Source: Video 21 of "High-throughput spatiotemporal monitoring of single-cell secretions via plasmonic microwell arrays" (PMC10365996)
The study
The authors place single cells in open microwells on a gold film pierced with nanoholes. Near-infrared light (850 nm LED) passing through the film both images the cell and senses its surroundings: material binding to the gold shifts the film's optical resonance, which changes the transmitted intensity at that spot.

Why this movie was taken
It belongs to the cell-death experiments. A human K562 leukaemia cell is treated with 10 µM shikonin to trigger necroptosis. The gold carries no receptors, so any released material that sticks can contribute to the signal. There is no fluorescent label. This is the greyscale optical movie of one well; the computed release map is a separate movie. The yellow line is the cell boundary found by a machine-learning tracker. Wells are 200 µm in diameter; there is no scale bar. Images are 2 min apart; the printed clock runs from 0 to 602 min.

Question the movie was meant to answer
How does the cell's appearance change over time, and does the light intensity around it change, when, where and how fast?

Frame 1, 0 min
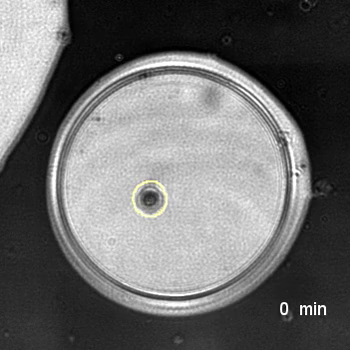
A single K562 cell, a leukaemia line that grows in suspension, rests on the well floor as a nearly perfect sphere. Its cortex and membrane tension keep it round because it does not spread on the substrate. While the plasma membrane is sealed, ion pumps hold its volume steady and its proteins, nucleotides and organelles stay inside. Shikonin is known from other work to generate oxidative stress and engage RIPK1 and RIPK3. In necroptosis, RIPK3 phosphorylates MLKL, which oligomerises and permeabilises the membrane, so water enters, the cell swells, and its contents escape. The bare gold should then register whatever sticks to it, without saying which molecule it is or proving which death pathway acted.

At the start, the cell looks intact. Its edge is smooth and circular, with no blebs or debris, and its dark centre and concentric rings fit a compact, refractile body bending the light. Scaled to the well, the cell is roughly 20 µm across, slightly inside the tracker's outline. The gold around it shows no halo centred on the cell, so no release is evident. The faint bands and the dark patch near the well's far edge are already present, so they belong to the baseline against which later change must be judged.

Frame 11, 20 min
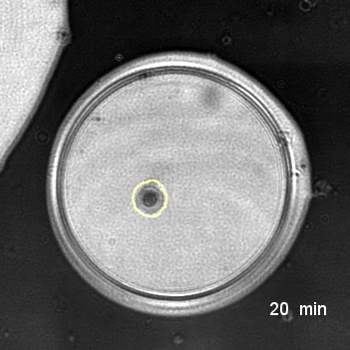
The cell is still holding its volume and its contents 20 minutes into the record, so any shikonin-triggered signalling has not yet broken the membrane barrier in a way this optical view can detect. It stays round and in the same place, with no bleb and no sign of the swelling expected once water rushes in through a leaky membrane. Its dark centre does lighten steadily, by about 15% over the first 16 minutes, and then levels off, while the gold beside it and the sharp rim of the well stay the same. The cell's optical thickness or refractive index therefore probably falls slightly before it breaks, perhaps because it flattens, shifts in height or takes up a little water; the view does not say which, and none of these would prove a necroptotic step. The small bumps in the outline are within the tracker's jitter.

The gold beside the cell keeps its baseline pattern, with no halo spreading outward, so no release is evident. Upstream steps, such as oxidative stress or RIPK1–RIPK3 assembly, could already be under way inside the cell, but they would be invisible here.

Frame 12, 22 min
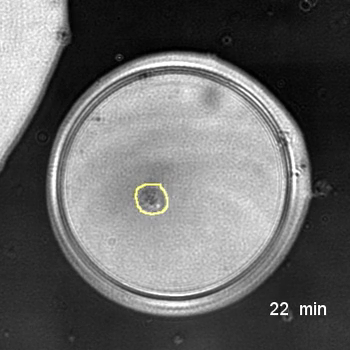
The cell has lost its membrane barrier, and its contents are spilling into the well, all within one 2-minute interval. The dark core and rings that marked a compact, refractile body have given way to a pale, granular interior with one bright speck. This is what we would expect if soluble cytoplasm escapes and the refractive index inside falls toward that of the medium, leaving organelles and nuclear material behind. The rim of the well stays sharp, so a focus change does not explain it.

At the same time the gold next to the cell darkens by about 20%, fading over some tens of micrometres. The darkening is deeper and reaches farther on the side facing the nearest wall than on the side facing the well's centre. Freely diffusing protein would cross that distance in seconds to tens of seconds, so the release was probably very recent and may still be under way, or much of it sticks close to its source. The lopsided halo could come from a local rupture, fluid drift, or confinement by the nearby wall.

The outline is about 10% smaller in area, but it sat loosely around the intact cell, so this neither shows nor excludes brief swelling between frames. Abrupt lysis fits MLKL-driven necroptosis but does not prove it.

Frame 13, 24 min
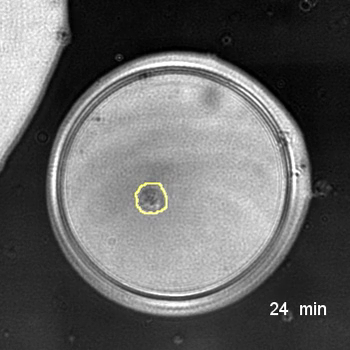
The corpse is completing its burst: material is still reaching the gold, and most of the new signal appears farther out. The darkening close to the remnant deepens only a little, from about 20% to 23%, but 50–65 µm away it grows by nearly half, and the halo extends on every side, including toward the well's centre. So the pulse was caught partway at 22 min, and contents released then, or still leaving through the ruptured membrane, have since travelled outward and stuck.

The halo remains strongest close to the corpse and on the side of the nearest wall. Freely diffusing protein should even out across the well within minutes, so a gradient this steep favours material that sticks near its source, although ongoing release could also help maintain it.

The ruptured cell sits as a leaky remnant in the same place, with much the same size and granular interior as 2 minutes ago. The bright speck near its edge has dimmed, perhaps because a refractile granule or vesicle shifted, dissolved or left the focal plane. No bleb or fragment separates from the cell.

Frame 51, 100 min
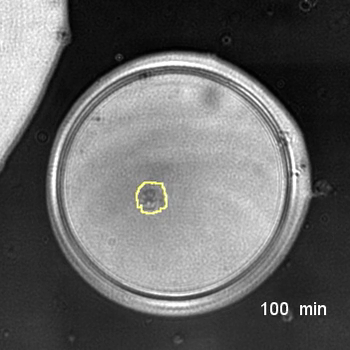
The permeabilised corpse first falls quiet and then begins a slow, second kind of release. After the burst the gold around it holds steady until about an hour into the record. From then on the darkening beside the corpse deepens again, by about 1% of the gold's starting brightness by 100 min, with smaller gains farther out. The change is too gradual to catch by eye, but it stands out against the gold across the well. Large or partly anchored material, such as protein complexes or chromatin-bound proteins, may be working loose and leaking out, though slow rearrangement of what is already bound could also add signal.

The steep, lopsided gradient from the burst survives throughout. Dissolved protein should cross this well within minutes, so most of that early material must be bound to the gold and come off very little.

The remnant itself keeps its place and size, with no blebbing, fragmentation or progressive collapse. Insoluble cytoskeleton, nuclear material and trapped organelles probably hold this shape without pumps or a sealed membrane. The granules inside look subtly rearranged, perhaps by passive settling or slow breakdown, and the notches in the outline are mostly tracker jitter.

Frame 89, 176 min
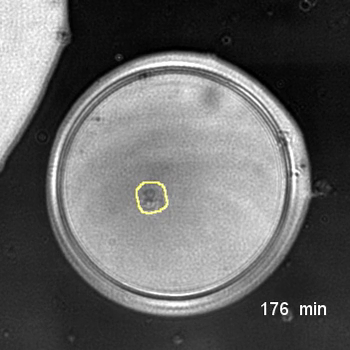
The corpse keeps leaking slowly. Over these 76 minutes the gold beside it goes on darkening, by roughly 1% of its starting brightness per hour, and the paler gold farther out darkens too. An illumination shift at about 157 min exaggerates the change, but the trend is already clear before it. Material that sticks is therefore probably still leaving the remnant, long after the burst. In other necroptotic cells, HMGB1 can escape in about 7 minutes or over about 110 minutes, depending on the cell (PMC6203740), so slow release after rupture has precedent. Which molecules leave here is unknown.

The dead cell otherwise remains a passive remnant. It keeps its position and size and sheds no bleb or fragment; a brief spur in the tracker's outline had no visible cell material beneath it. The bright granules inside vary a little in contrast without a steady trend, so breakdown of trapped organelles or chromatin is possible but not shown. Hydrolases freed from lysosomes could do this without any energy supply. With no phagocyte in the well, nothing would clear the corpse.

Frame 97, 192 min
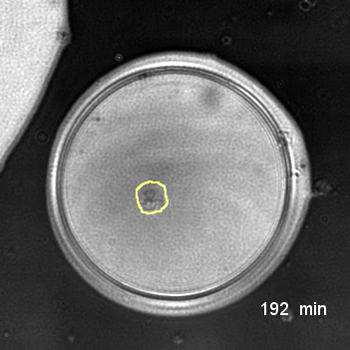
The dead cell does not visibly change over these 16 minutes. The remnant keeps its place, size and internal pattern, with a darker, ring-like body above a few brighter granules, and the small changes in its outline are tracker jitter. That the pattern holds suggests the granules are lodged in an insoluble residue, probably cytoskeleton and condensed nuclear material, because loose particles of that size should jostle by Brownian motion.

The darkened gold keeps the same lopsided gradient, with no second pulse and no recovery, so the products of the early burst remain bound 170 minutes after the membrane failed. The slow leak seen earlier would add only a fraction of a per cent in 16 minutes, and the small deepening here is of that order, so this interval neither strengthens nor weakens it.

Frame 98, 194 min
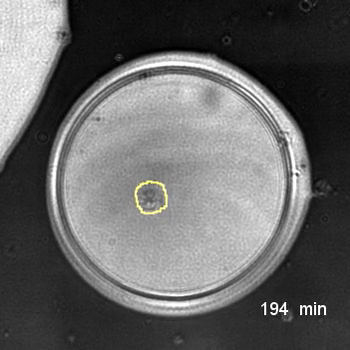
The dead cell does not visibly change over these 2 minutes, and nothing suggests a second release. The remnant keeps its place and size. The gold around it lightens abruptly by a per cent or two, but the neighbouring well and the background fringes shift in the same frame, so this is a change in illumination and not bound material coming off.

Inside the corpse, the ring-like body and the brighter granules below it are still recognisable, though the dark gap between them looks a little more distinct. This appears together with the illumination shift, so it is probably optical. Passive jostling in a permeabilised, ATP-depleted shell could also cause a small movement, and these two frames alone cannot exclude it.

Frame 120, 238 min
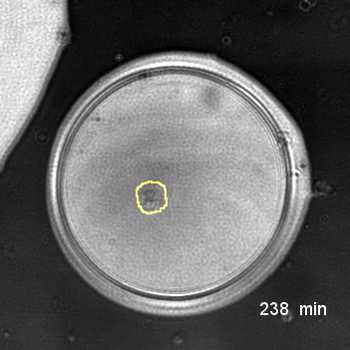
The corpse continues its slow leak over these 44 minutes, without a second burst and without disintegrating. From 194 to 232 min the gold beside it darkens by nearly another 1% of its starting brightness, while the lopsided gradient from the burst stays in place; a further small step at 234 min is shared by the whole field and is optical. More than 3.5 hours after rupture, the early material therefore remains bound, and a little more that sticks is probably still arriving.

The remnant keeps its place and size and sheds no fragments. The ring-like body inside it stays recognisable, while the granules below look somewhat less distinct than at 194 min. Their contrast varies from moment to moment without a clear trend, so this is not good evidence for progressive digestion. The sharper dark gap I noted at 194 min has not developed further, which fits an optical fluctuation better than lasting rearrangement.

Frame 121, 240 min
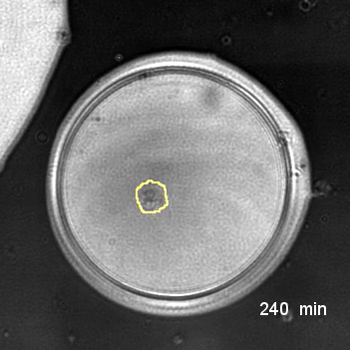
The dead cell does not visibly change over these 2 minutes. The remnant keeps its place and size, and the ring-like body still sits beside the brighter granules. Slight differences in their contrast are no larger than the flicker seen between earlier neighbouring frames. The small peak and sharper corner in the tracker's outline have no clear bleb or escaping fragment beneath them, so they do not indicate renewed membrane activity.

The darkened gold keeps its lopsided gradient, with no new pulse and no clearing, as expected if the early burst's products remain bound. A leak as slow as that of the past hours would add only a few hundredths of a per cent in 2 minutes, so this pair of frames cannot test it, nor slow digestion of the residue or gradual unbinding.

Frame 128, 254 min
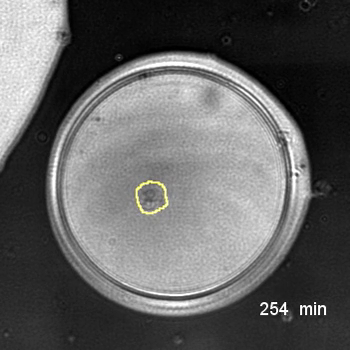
The dead cell shows no clear structural change over these 14 minutes. The permeabilised remnant keeps its place and size, and the ring-like body and the granules below it keep their arrangement, their contrast varying only within the usual flicker. A narrow spur in the tracker's outline at 252 min is gone by 254 min, with no bleb or escaping fragment beneath it, so it was a segmentation error and not renewed membrane activity.

The darkened gold keeps its lopsided gradient almost four hours after rupture, with no second pulse and no clearing. The early material therefore stays bound. The gold beside the corpse darkens by a few tenths of a per cent at most, in line with the slow leak of the previous hours but close to the noise over so short a time.

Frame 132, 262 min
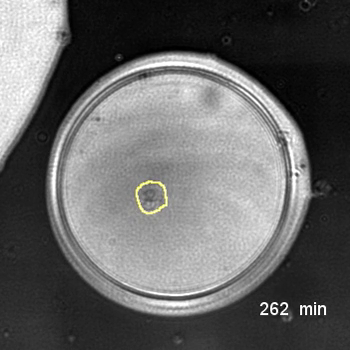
The dead cell does not visibly change over these 8 minutes. The permeabilised remnant keeps its place and size, and the ring-like body still sits beside the brighter granules, with contrast changes no larger than the usual flicker. The corner of the outline that flattens and returns has no bleb or fragment beneath it, so it is tracker jitter. Freed hydrolases could be digesting the residue, but an insoluble residue that is simply stable would look the same over so short an interval.

The darkened gold keeps its lopsided gradient, with no second pulse and no clearing, as expected if the early burst's products remain bound four hours after rupture. The slow leak seen over longer spans would be too small to separate from noise here.

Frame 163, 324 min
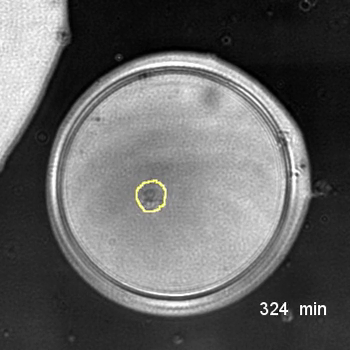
The corpse goes on leaking slowly over these 62 minutes, with neither a second burst nor disintegration. The gold beside it darkens by about another 1% of its starting brightness compared with gold across the well, on every side of the corpse and also farther out. This steady gain five hours after rupture suggests that material still escapes from the residue and sticks on top of the bound products of the burst. Loosened chromatin proteins, large complexes or digestion products are plausible sources, but nothing here identifies them.

The permeabilised remnant keeps its place, and its ring-like body persists, so whatever insoluble material holds that structure together has outlasted the membrane by five hours. The tracked outline becomes rounder and about 5–7% smaller in area, losing a corner beside the granules. The change is gradual and no fragment is shed, so slight thinning at the margin may contribute along with tracker error. The granules look somewhat flatter, but their contrast rises and falls along the way, so settling or slow breakdown is possible but not shown.

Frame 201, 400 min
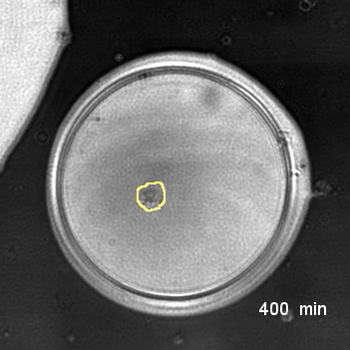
The corpse's tracked margin draws in while its slow leak continues. Over these 76 minutes the outline loses about 13% of its area and narrows by up to a tenth, and from 374 min its edge stays flattened on the side away from the granules. That lasts longer than the usual jitter, so some peripheral residue may have collapsed or thinned. A faint margin blending into the darkening gold could mislead the tracker in the same way. The ring-like body and the granules stay recognisable in a mottled interior, so the core is holding while the edge becomes harder to see, and no fragment is shed.

The gold beside the corpse darkens by about another 1% of its starting brightness, keeping the lopsided gradient more than six hours after rupture. The gain is smaller farther out, so the newly arriving material mostly binds close to its source. Gradual loss of loosened residue from the corpse would explain both the fading margin and the growing signal, but the frames do not show that the one feeds the other.

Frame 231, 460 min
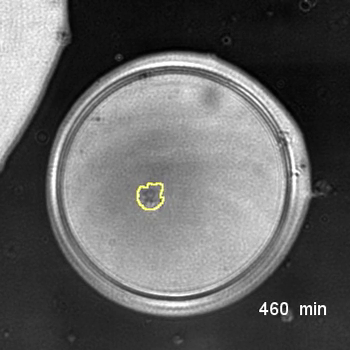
The corpse is probably thinning at its margin, slowly and without a new burst. Over these 60 minutes two indentations appear in the tracked outline, one on the side away from the granules and one on the side facing the well's centre. They deepen in steps and persist, unlike the spurs that came and went earlier. This modestly supports the peripheral loss I suggested at 400 min, perhaps as cortical cytoskeleton and membrane residue loosen or collapse inward.

The visible residue still looks roughly round, however, and the corner of outline left between the indentations encloses little more than grey like that of the nearby gold. The notches therefore probably mark where the margin has become too faint for the tracker, and do not show true bites or shed pieces. The core, with its ring-like body and granules, stays in place.

The gold near the corpse darkens by almost another 1% of its starting brightness, on top of the lopsided gradient left by the burst. Slow release of material that sticks therefore continues more than seven hours after rupture, and loosened margin may be one source.

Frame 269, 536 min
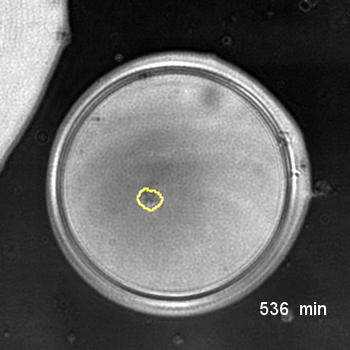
The corpse keeps a compact insoluble core while its margin fades from view, still with slow release and no second burst. The tracked outline becomes a smaller oval over these 76 minutes, about 15% shorter along the axis through the ring-like body and the granules, with nearly all of that loss on the side away from the granules. The corner between the two earlier indentations persists to about 510 min, then drops out by 524 min. It held little more than grey like the nearby gold, so this sudden step is mostly the tracker giving up a margin already too faint to follow, not a piece breaking away. The new boundary also runs across the far part of the ring-like body and hides it, so the movie cannot say whether that part of the residue has gone. The granule side barely moves. Slow thinning of cytoskeletal and membrane residue probably contributes, but the outline exaggerates its size and speed.

The gold around the corpse darkens by about another 1% of its starting brightness, with no distinct new patch beside the lost margin. This even, gradual gain points to continued slow leakage from the residue, while the lopsided pattern from the rupture remains bound.

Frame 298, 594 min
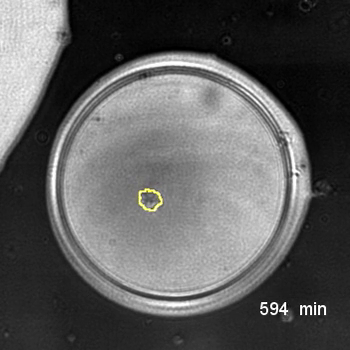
The corpse persists as a compact, insoluble residue nearly ten hours after rupture, and its slow release has not stopped. The gold beside it darkens by a little under 1% of its starting brightness over these 58 minutes, while gold 50–65 µm away gains only a few tenths. The material still arriving therefore binds mainly close to the corpse, as expected for a weak, steady source of sticky or large molecules. No second burst occurs, and the lopsided gradient from the rupture does not clear.

The mottled core and the granules below it hold their place, so whatever scaffold remains, probably cytoskeleton and condensed nuclear material, is still resisting dispersal. The tracked outline shrinks only slightly, and its narrower width at 594 min is a change on one flank in a single frame, too small to separate from tracker jitter. The core does not contract with it and no fragment separates.

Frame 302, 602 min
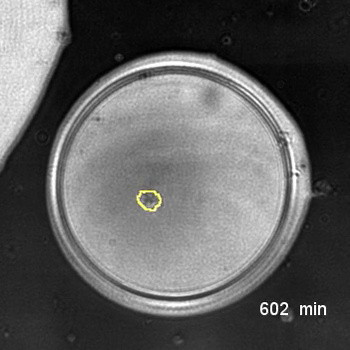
The corpse does not visibly change over these last 8 minutes. It stays in place as a mottled, insoluble residue and sheds no fragment. The tracked outline flickers in width and gains and loses a corner around 600 min while the core stays still, so this is jitter. The longer loss of margin may still be real, but its size is uncertain.

The darkened gold keeps its lopsided gradient, about 9.7 hours after rupture. Across the whole record, the cell held its contents until at least 20 min, lost its barrier by 22 min, and finished a first burst by about 24 min that darkened the nearby gold by over a fifth. After a pause until about an hour, the gold there deepened gradually by almost another tenth of its starting brightness, nearly evenly around the corpse. The most likely reading is a burst of soluble contents that bound near the cell, followed by a slow leak from the residue. Such abrupt lysis fits MLKL-driven necroptosis, but without a pathway marker or inhibitor, another form of lytic death remains possible.

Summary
The K562 cell stayed round and sealed until at least 20 min, though its dark centre lightened by about 15% in the first 16 min. By 22 min its membrane barrier had failed: the interior turned pale and granular, and the surrounding gold darkened in a lopsided halo. Soluble cytoplasm probably escaped and stuck nearby, leaving a residue of cytoskeleton, nucleus and organelles. In K562 cells, 10 µM shikonin kills mainly through RIPK1, RIPK3 and MLKL (PMC7521527), but no pathway marker appears here.

The burst was essentially over by 24 min. The halo held steady until about an hour, then deepened slowly to the end, by roughly 1% of the gold's starting brightness per hour. The cell therefore showed two modes: a burst, then a gradual release. The corpse stayed in place without fragmenting. Its tracked outline changed little until about 260 min, then roughly halved in area by 602 min, partly through tracker error.

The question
Between 20 and 22 min the cell lost its dark, ringed appearance, and gold within about 35 µm of its centre darkened by 20%. By 24 min this was 23%, and darkening 50–65 µm away had grown by nearly half, so the burst took no more than about 4 min; its true speed is unresolved. Compared with gold across the well, the nearby darkening reached about 24% at 100 min, 29% at 400 min and 32% at 602 min. The late gain was nearly even around the corpse and smaller farther out. Molecular identity, absolute amount and necroptosis itself are not shown.

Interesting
The slow phase is probably real release. In a companion well holding a necroptotic cell that only burst, the nearby gold darkened as much but then hardly changed for 3.5 hours, which argues against general fouling or maturation of the bound layer. The study's own release map for this well also rises to the end. In other necroptotic cells HMGB1 leaves in about 7 min or over about 110 min, and histone H3 stays in the nucleus at first (PMC6203740), so nuclear material leaking late is a plausible guess. I am fairly confident of the deepening, less so of its source. Labelled HMGB1 and histone, with nuclease or protease inhibitors, would test it.

The halo leans toward the nearest wall, and so does the one in the companion well. Confinement by the wall may trap released material there, though local rupture or fluid drift could also contribute. Cells placed at the well's centre, with tracer beads, would separate these.

The residue seems to shrink after about 260 min without shedding visible pieces, while the gold nearby keeps darkening. Freed hydrolases may be digesting it, and its products may feed the slow signal. This link is a guess, because the margin fades into the gold and the late outline cuts across the core. Labelled actin and chromatin with quantitative phase imaging would show what is lost.

